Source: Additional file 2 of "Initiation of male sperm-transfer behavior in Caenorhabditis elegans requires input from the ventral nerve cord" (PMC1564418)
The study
The authors watch living males mate with adult hermaphrodites, describe the sperm-transfer step of mating, and use mutants, cell ablation and transgenes to ask which genes and cells control it.

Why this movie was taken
It is part of the basic description of sperm transfer, filmed while a male is mating. Genotype is not given for this file; it probably shows an unmutated reference male (plg-1; him-5) with a sluggish unc-31 hermaphrodite, as in the paper's assays. There is no fluorescent marker: this is transmitted light, and the colours report nothing. The paper describes a colour digital camera for recordings and a dissecting microscope of up to 660x. It is a single panel, with no labels, clock or scale bar. The first frame is out of focus. Frame interval is not stated, and about half of the 662 frames are repeats. Sperm are stored in the male's seminal vesicle and leave through the vas deferens and cloaca; none of these is labelled here.

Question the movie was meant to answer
During mating, does material move inside the male or out of him, where, and how does any movement change over time?

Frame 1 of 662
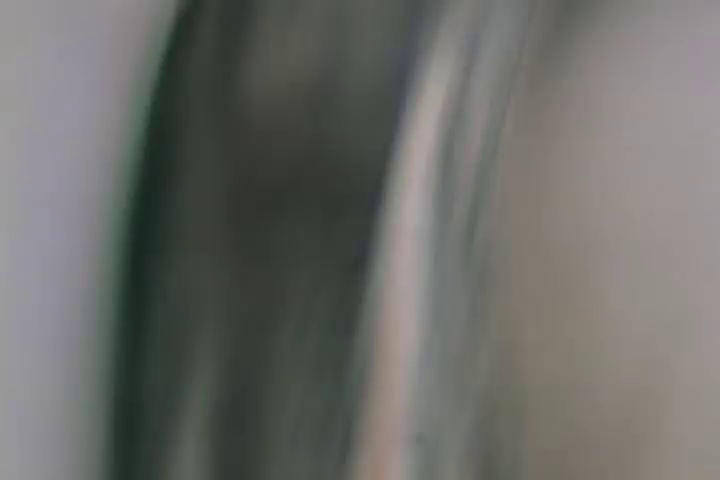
A male *C. elegans* transfers sperm by pressing his tail fan against a hermaphrodite, finding her vulva with sensory neurons in the tail, and driving his two spicules through it by muscle contraction. Stored spermatids must then leave the seminal vesicle, pass the valve-like cells at its exit, travel down the vas deferens and emerge at the cloaca into her uterus. From other work, secreted seminal factors activate the spermatids around the time of transfer, turning them into crawling sperm. The partner is probably an *unc-31* hermaphrodite, whose impaired dense-core vesicle release makes her sluggish, so the pair stays easy to follow. The movie asks whether material starts to move in the male, where it goes, and whether its flow is steady, halting or staged.

At this moment the state of transfer cannot be read. A broad, dense body lies alongside a paler, narrow band, with more fine lengthwise lines beyond it; these may be two apposed worms, or one worm's dense gut beside a clearer tissue, since focus is too poor to decide. No tail fan, spicule, vulva or sperm mass can be recognised, so neither spicule insertion nor sperm release can be claimed or excluded yet.

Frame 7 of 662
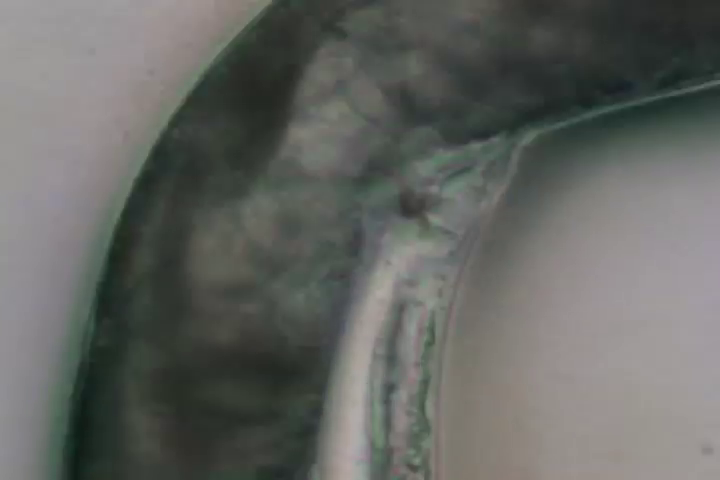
The pair is now recognisable: the male is probably holding his tail against the hermaphrodite's vulva, the posture needed for transfer. The broad, bent, dark worm is very likely the hermaphrodite, and paler, rounded contents interrupt her dense gut beside the contact, as expected of a uterus holding eggs at mid-body. The slender body on the inside of her bend is probably the male's tail. It tapers to a wedge against her cuticle, with oblique lines that could be fan rays. This settles the earlier doubt in favour of two apposed worms. The pale band is probably mostly clear tissue on the male's ventral side, since it continues into his tail with no cuticle separating it from his granular column; any gap between the worms must be narrow.

A small dark spot at the contact may mark the spicule and cloacal region, though insertion cannot be confirmed. Lengthwise structures in the male may include the vas deferens, but no sperm mass can be followed. The contact came into view through refocusing and reframing, so neither its formation nor sperm release is shown.

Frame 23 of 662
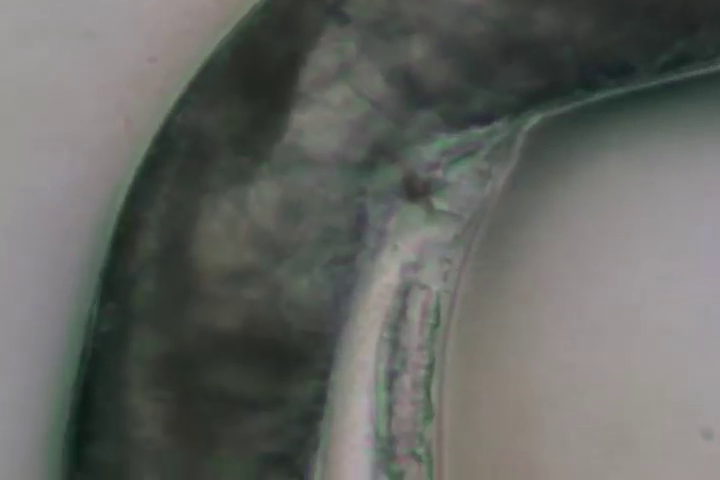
The male keeps his tail locked in place, and no transfer has visibly begun. The tail's wedge, the oblique lines and the dark spot keep nearly the same arrangement against the hermaphrodite's cuticle. The whole scene shifts together, loose debris included, so this is movement of the field rather than thrusting or searching along her body. Such a steady hold would fit inserted spicules. In other work, prolonged contraction of the spicule protractor muscles keeps the male anchored through transfer, but the spicules cannot be resolved here.

Inside the male, a granular column with dark edges runs toward the contact and fades just short of the dark spot. It could be the vas deferens or the gut, which both lead to the cloaca. Its outline sharpens slightly, but no granule or bulge advances along it. If it is the vas deferens, sperm are probably still held upstream, out of view.

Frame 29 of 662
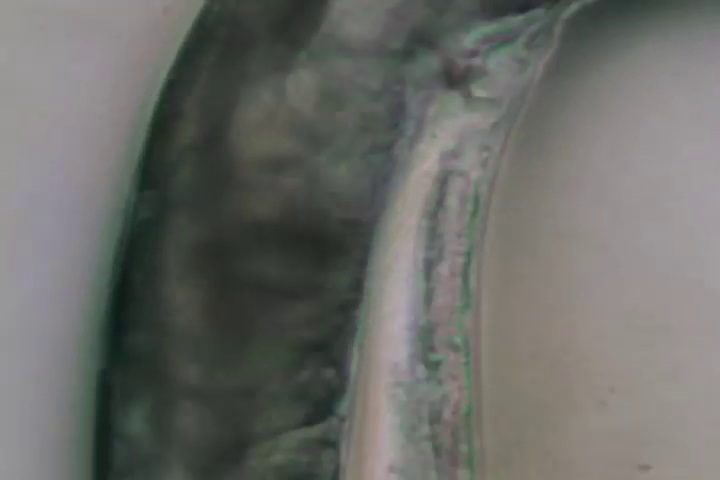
The male keeps his hold on the hermaphrodite while a stretch of his body nearer the head comes into view, and there the presumed vas deferens holds granular material with a distinct tailward edge. The dark spot, the oblique lines and the end of the granular column keep their relative positions while the whole pair moves through the field. The brief loss of detail midway is defocus, so it says nothing about the tissues.

The granular material lies on the hermaphrodite-facing side of the column. Because the vas deferens lies ventral to the gut, it is probably the contents or wall of that duct, leaving the column as gut. Its edge against smooth tissue nearer the tail could be the leading edge of sperm already released from the seminal vesicle, or a change between duct cell types. Too few usable frames show it to say whether it is advancing.

No material is seen leaving the cloaca.

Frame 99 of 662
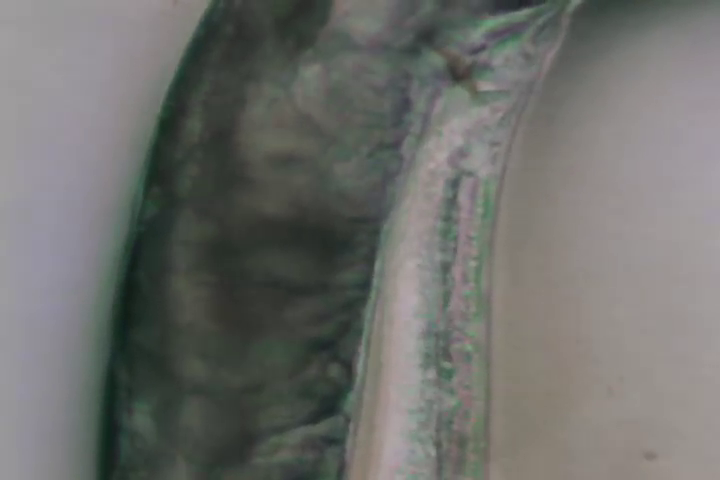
The male is moving sperm: granular material advances along the ventral side of his presumed gut toward the cloaca. Its front starts behind a dark fleck in the gut, passes it and fills formerly smooth tissue nearer the tail, covering roughly two of his body widths, while the fleck and the end of the gut barely move. Single grains behind the front travel with it, which separates real flow from refocusing. The pace is nearly steady until about frame 85, then quickens as the front nears the end of the gut.

This path fits the vas deferens, and the material is most likely a mass of spermatids, perhaps mixed with secreted globules. Stored spermatids do not crawl, so they are probably pushed in bulk, after the valve opens, by pressure from the seminal vesicle or duct; the source is out of view.

By the end the grains reach the level where the gut ends, but no material can be seen leaving the cloaca or entering the uterus. The sharper dark bar at the contact is probably the spicules, although better focus contributes to its clarity.

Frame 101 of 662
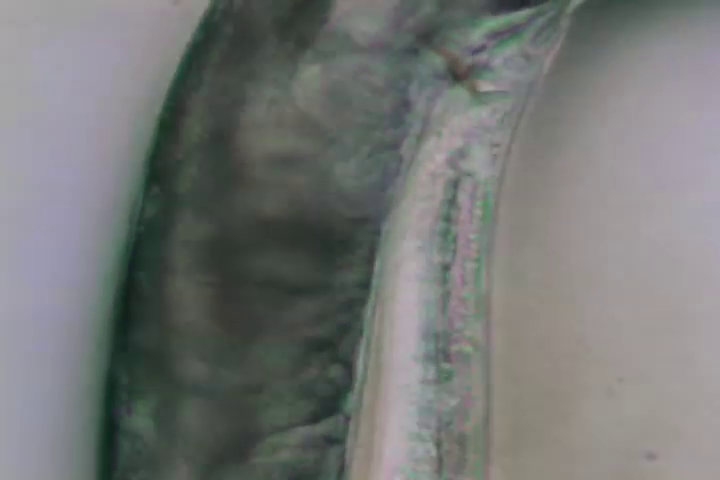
The male keeps his tail locked on the hermaphrodite, and sperm are probably still passing through the last part of his duct. The grains remain near the tail end of the presumed gut, while the duct behind them looks smoother than before. The rear of the mass moving on would do this, but the whole field brightens over the same frames, so two neighbouring images cannot show how much is real thinning.

The hermaphrodite's body wall and the paler contents near the contact hold their form, with no sign of material arriving in her uterus. The dark, angled mark stays where the two bodies meet. That suits hardened spicules anchored at the vulva, but insertion is still probable rather than shown.

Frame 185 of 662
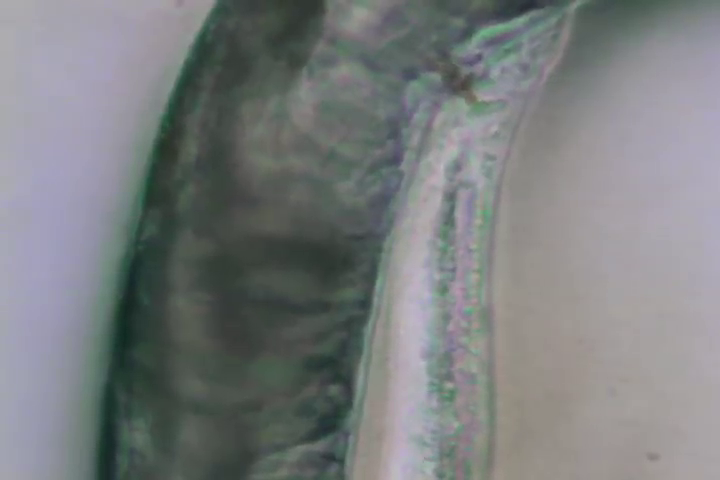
The male's duct clears after the front arrives, as expected if the sperm mass drains through the cloaca. Grains hurry past the tail end of the presumed gut until about frame 110, the last ones moving faster than the first front. By about frame 117 the ventral strip is smooth along most of its visible length. Gut granules stay sharp as the strip clears, so defocus alone does not explain it, although the field brightened at the start. The exit itself is not resolved, and the paler contents of the hermaphrodite keep their broad form, so filling of the uterus is inferred rather than seen.

The gut joins in. Its part nearer the head slides tailward while its tail end stays put, so the tube bunches up, most strongly near frame 121, and lengthens again by about 157. In other work the male's intestine scrunches as sperm start to move and straightens at release, perhaps helping to push them (PMC5295609). Here the bunching accompanies the clearing but cannot be shown to cause it.

The dark mark stays at the contact, so spicule anchoring remains plausible. After the clearing, only a few faint specks seem to run tailward.

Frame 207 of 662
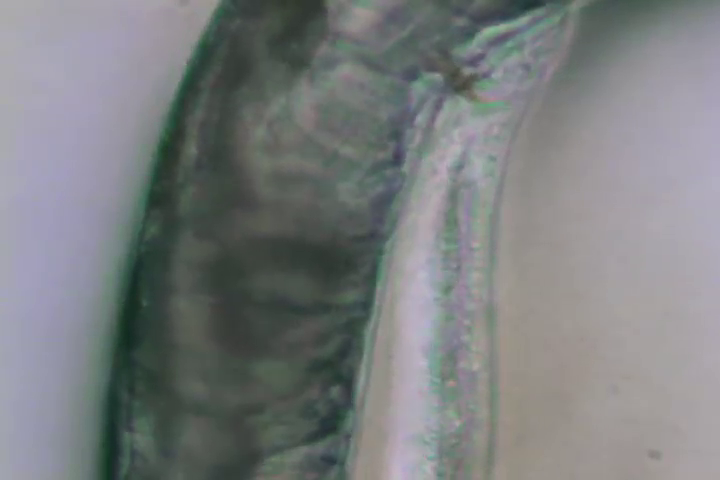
The male keeps his tail locked on the hermaphrodite, and no bulk flow of sperm is visible in his duct. For most of the interval the presumed gut and the smooth ventral strip hold their arrangement, with no front or bulge travelling toward the cloaca. A few faint specks beside the gut border seem to shift tailward, so a thin trickle may continue. The only abrupt change comes at the end: the male's granules soften while the hermaphrodite's body edge sharpens, so this is a new focal plane rather than moving contents.

The dark mark stays at the contact and now looks more branched, with crossing arms. That could fit the paired, hardened spicules seen at a different depth, but not a fresh thrust. A smooth duct with continued anchorage suggests that the first mass has passed and that the male is holding on between pulses, or emptying too thinly to detect. The paler contents of the hermaphrodite, probably eggs, show no sign of material arriving around them.

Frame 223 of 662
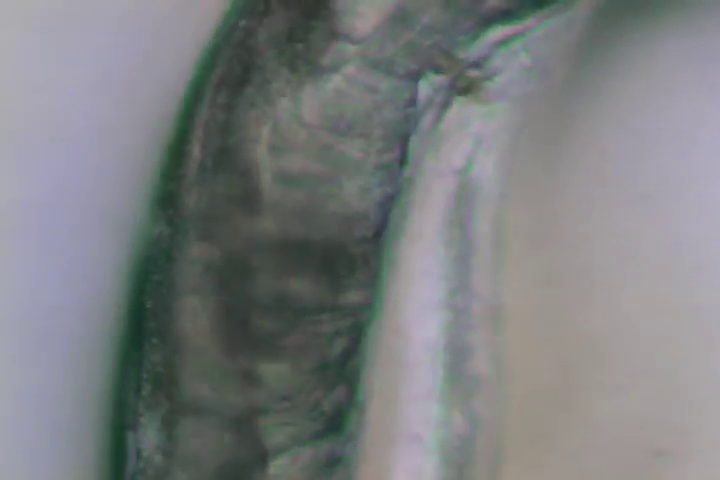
The male stays anchored at the hermaphrodite's vulva, and no movement of sperm can be seen in his duct. The only large change comes at the start, when his granules and outer cuticle blur as the folds inside the hermaphrodite sharpen. This is another change of focal depth. Afterwards the dark presumed gut and the smooth ventral strip keep their borders, with no bulge or front moving toward the cloaca. The blur would hide individual spermatids, so slow flow cannot be excluded.

The dark mark stays distinct at the contact while the male's flank blurs, so it probably lies near the depth of the hermaphrodite's sharpened tissue. That modestly supports spicules held in the vulva. However, its arms look more compact by the end, so the crossing shape at frame 207 is not good evidence for two separate spicules.

Her paler contents, probably eggs in the uterus, hold their arrangement, with no sign of sperm arriving.

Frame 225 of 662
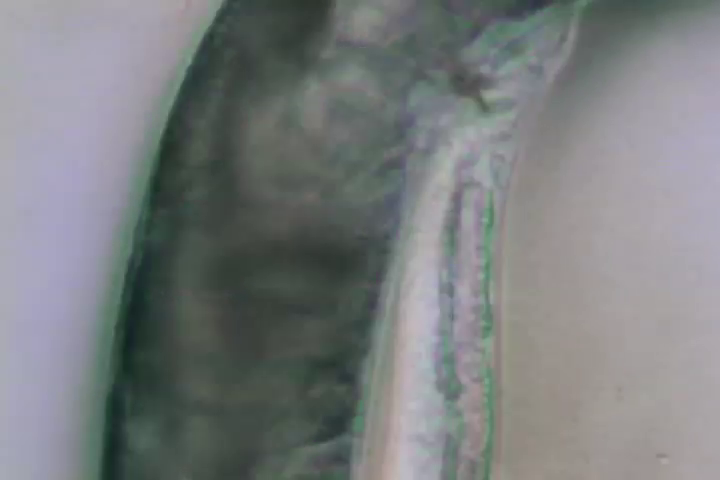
The male keeps his tail locked at the hermaphrodite's vulva, and no sperm flow is visible in this very short interval. The one abrupt change is focal depth: his tissues sharpen while her gut and probable eggs blur, so the reappearing granules are not newly arrived material.

His presumed gut now looks like a tube, with two dark, beaded borders around a paler granular interior. It ends bluntly before the dark mark, where it probably narrows toward the cloaca. The strip between this tube and the hermaphrodite, the likely vas deferens, is mostly smooth near the tail. With his tissues in focus, this argues against a dense sperm mass there now and fits a duct that has largely emptied after the earlier flow.

The dark mark stays distinct at the contact with the male in focus, so my frame 223 inference that it lies at the hermaphrodite's depth was too strong. Spicules anchored between the two animals remain plausible, but insertion is unresolved.

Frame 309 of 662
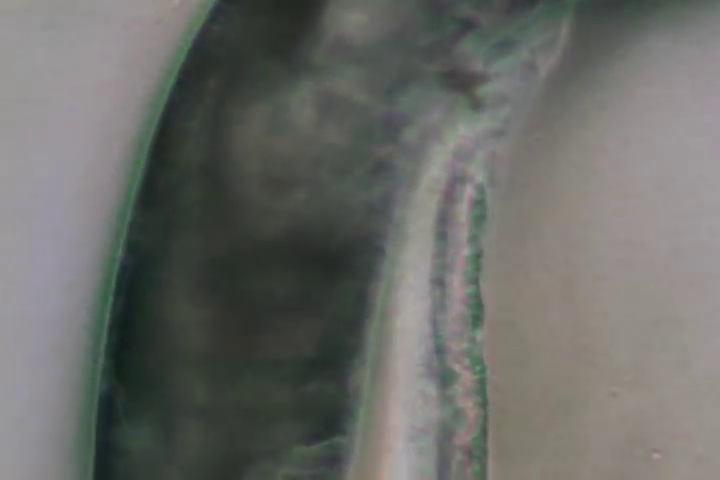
The male resumes or continues delivery: small grains stream through his presumed vas deferens toward the cloaca while he stays anchored at the vulva. They appear as scattered specks beside the presumed gut, not as one packed front, and many follow one another tailward over most of the interval at a pace comparable to the first advance. The gut's own granules stay in place meanwhile, so neither drift nor refocusing explains the movement.

These grains could be spermatids following the first mass in looser order, or secreted globules from the duct wall; they are too small here to tell. The thinner stream suggests that transfer is staged, with a dense first mass followed by a dilute flow. The specks fade from view before the contact, so their release is not seen.

An early change of focal depth thickens the dark outer border of the gut and fades his cuticle line, so that thickening is not evidence of contraction. The dark mark keeps its place at the contact without thrusting, consistent with sustained spicule anchorage.

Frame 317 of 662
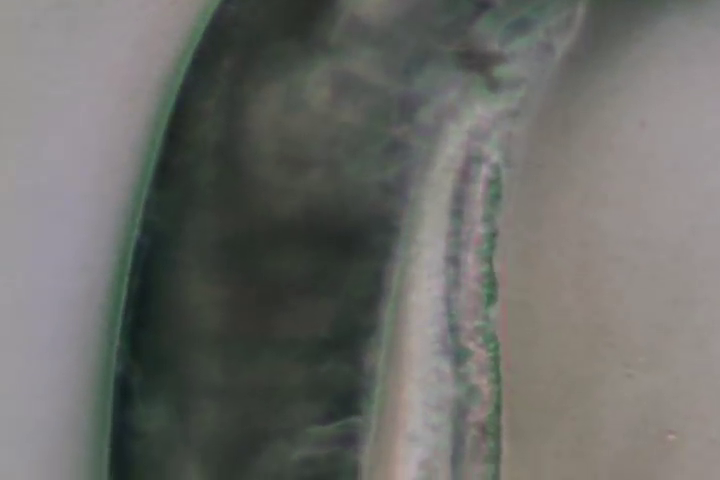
The male keeps his tail locked on the hermaphrodite, and the grains in his duct cannot be followed further over this short interval. The whole pair drifts through the field together with loose debris, while the dark mark, the blunt end of the presumed gut and the folds inside the hermaphrodite keep their spacing. This is therefore not thrusting or a change in the male's grip.

In the presumed vas deferens, fine texture beside the notch in the gut border stays nearly level with that notch and looks slightly grainier along the edge toward the tail. No front or bulge pulls away, so the stream seen just before may be thinning or pausing, or may be masked by the drift. A pale break in the gut's outer border also becomes a little clearer without travelling, which argues against a wave of gut contraction here.

Nothing visibly leaves the cloaca.

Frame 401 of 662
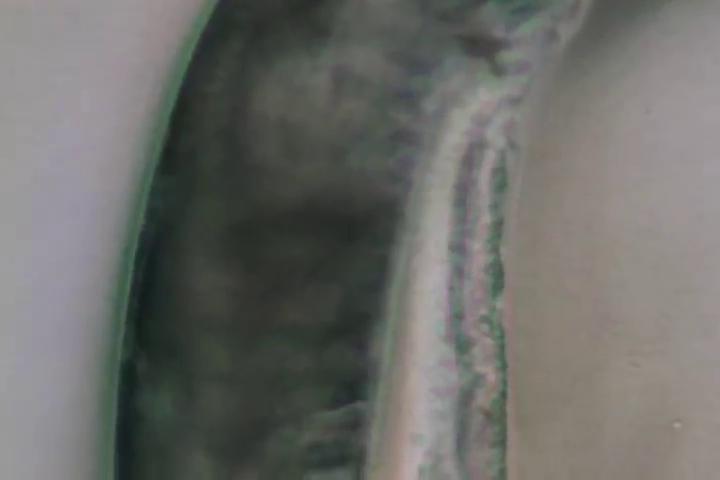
The male's presumed gut bunches up and relaxes beside the duct while his tail stays locked at the vulva. From about frame 325 to 349, gut tissue nearer the tail slides headward and tissue nearer the head slides tailward, toward a waist at the notch. The two then part again, with recovery by about frame 389. The blunt end of the gut stays put, so this is a local shortening and not a drift of the field. In other work the intestine changes shape as sperm move and its muscle may help to squeeze them along (PMC5295609); no dense sperm mass accompanies this squeeze here.

Duct contents are not quite still. Around frames 375 to 390 a small grain runs tailward past the notch and then stops short of the cloacal region. One grain moving alone suggests a trickle, with little left in this stretch or little pressure behind it. Otherwise the duct stays mostly smooth near the tail, with coarser grains toward the head that could be waiting spermatids or duct cells.

The dark mark, gut end and debris drift together late in the interval, so he is neither thrusting nor changing his grip. A partial return of focus to his tissues sharpens his cuticle.

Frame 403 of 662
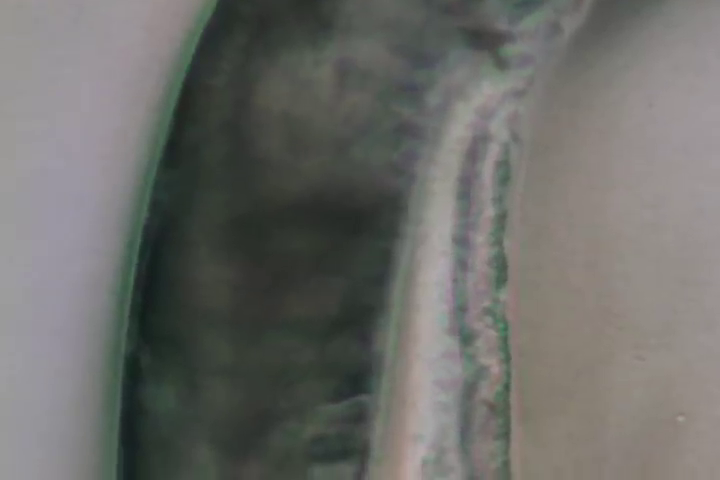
The male keeps his hold on the hermaphrodite, and the contents of his duct do not visibly advance over this very short interval. The pair and the loose debris drift together by a similar small amount, so this is movement of the field, not a thrust or a change of grip.

The faint patches in the presumed vas deferens, just headward of the notch in the gut border, shift with the notch and with the folds inside the hermaphrodite. Nothing pulls ahead toward the cloaca. Whether these patches are waiting spermatids or duct cells therefore stays open: both would sit still if the valve upstream were closed, and slow flow could be missed over so short a time. The rounded inclusion and pale break in the presumed gut also keep their places, giving no sign of a contraction there.

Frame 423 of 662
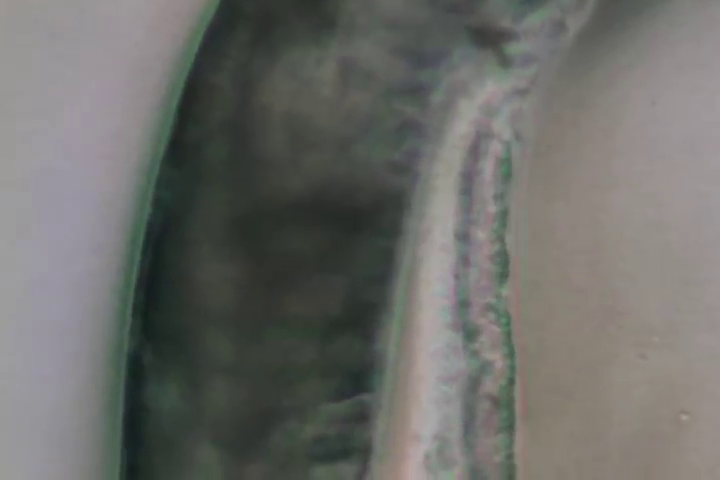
The male keeps his tail locked at the vulva, and his duct shows no clear flow in this interval, though one weak hint of movement appears far from the cloaca. At the headward limit of view, a coarse, darker patch in the presumed vas deferens becomes more distinct and seems to sit slightly further tailward, while the notch in the gut border and the hermaphrodite's folds nearly keep their places. More spermatids seeping down could do this, but the shift is barely larger than the jitter of the field, and duct cells coming into sharper focus would look similar.

The fainter patches beside the notch stay level with it, and the duct near the tail remains smooth, so no new sperm mass passes this point now. The gut's pale break and beaded borders also stay put, giving no sign of another squeeze. After the earlier flow, this quiet stretch fits a pause in transfer.

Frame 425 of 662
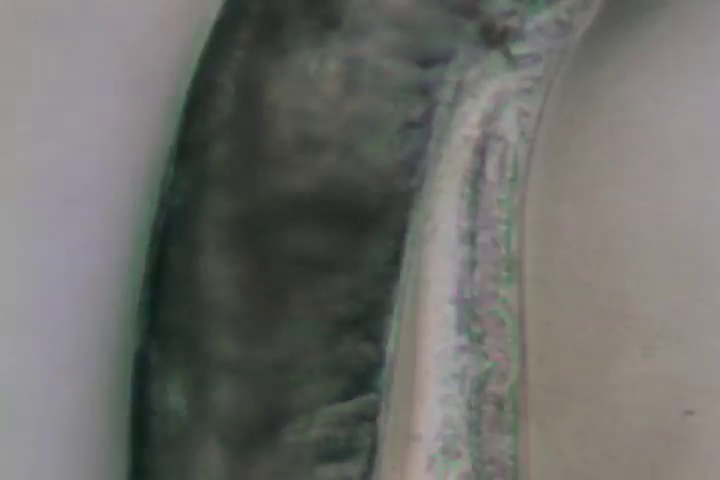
The male keeps his tail locked at the vulva, and no sperm visibly advance over this very short interval. The abrupt change is focal depth: his outer cuticle returns as a thin line, and a drifting speck flips from bright to dark. The heavy outer border of his presumed gut breaks up at the same moment into fine granules, so its earlier thickness was at least partly optical and not a sign of contraction.

With his tissue sharper, the ventral side of the gut shows distinct grains in the presumed vas deferens from the notch headward, while the duct nearer the tail stays smooth. The coarse patch at the headward limit of view stays about where it was, which weakens my frame 423 hint of tailward movement. The boundary could be the leading edge of spermatids held in the duct, or a change between granular and smooth duct cells. Only its later advance past the notch would favour sperm.

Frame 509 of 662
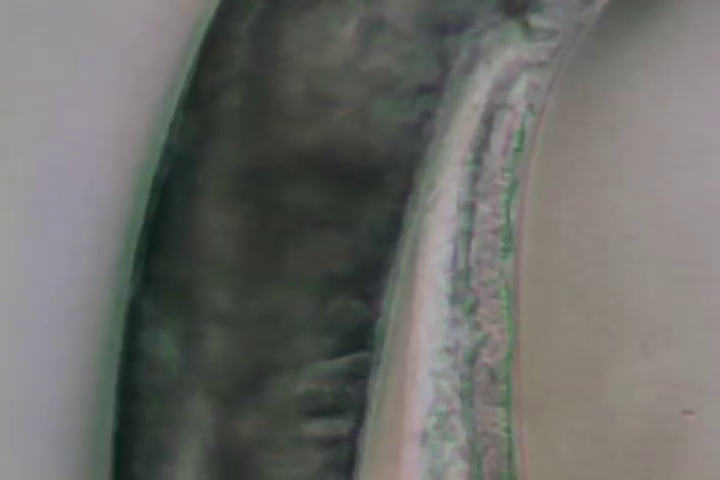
The male's duct contents creep toward the cloaca again, then slow almost to a stop, while his tail stays locked at the vulva. Between about frames 469 and 505, small dark grains beside the presumed gut border pass the notch and move tailward by somewhat less than one of his body widths. Two neighbouring features move and slow together, while the gut beside them stays put. The boundary therefore partly passes the test I set at frame 425: at least some grains there are moving contents and not duct cells. The slowing suggests falling pressure or a duct too sparsely filled to keep moving.

A spell of defocus comes first, then the pair drifts and brings more of the duct toward his head into view, where coarse grains look more extensive. Those farther headward mostly stay in place, so resting spermatids and secretory cells both remain possible for them.

The dark ventral border of the presumed gut can now be followed as a curve toward the cloacal region, supporting a hindgut narrowing there. Wavy outlines inside the gut appear with refocusing and do not travel, so they show no clear contraction. Nothing visibly enters the hermaphrodite.

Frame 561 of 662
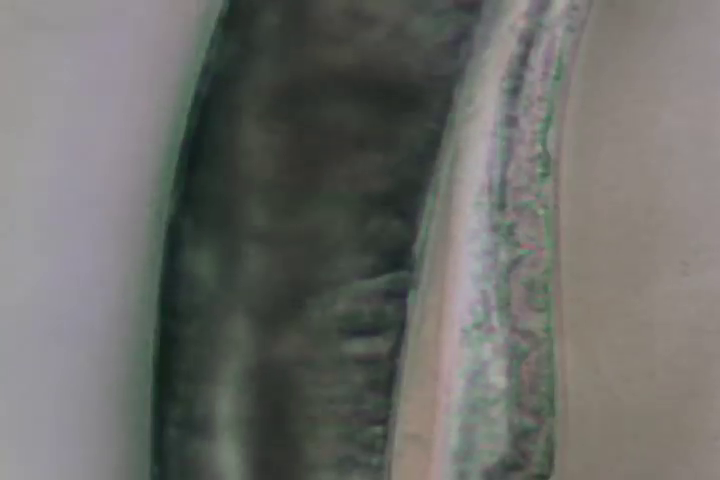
The male's duct contents show no new front, and the grains that had crept tailward stay nearly at rest, although more of the presumed vas deferens toward his head is now visible. The pair slides through the field, and the boundary between granular and smooth duct keeps nearly the same spacing from the gut notch and the hermaphrodite's folds before and after a spell of defocus. This fits a pause in flow better than continuing bulk transfer, though defocus could hide slow creep.

The newly exposed duct is broader and holds pale, rounded patches with darker edges. These could be packed spermatids, secretory vas deferens cells or the large secreted globules known from adult males (PMC3219595); outlines are too soft to choose, and I cannot place the valve. The rounded outline in the gut sharpens and fades with focus, so it shows no contraction.

The dark mark at the contact leaves view, so spicule anchorage and release from the cloaca can no longer be judged, though the two bodies remain aligned.

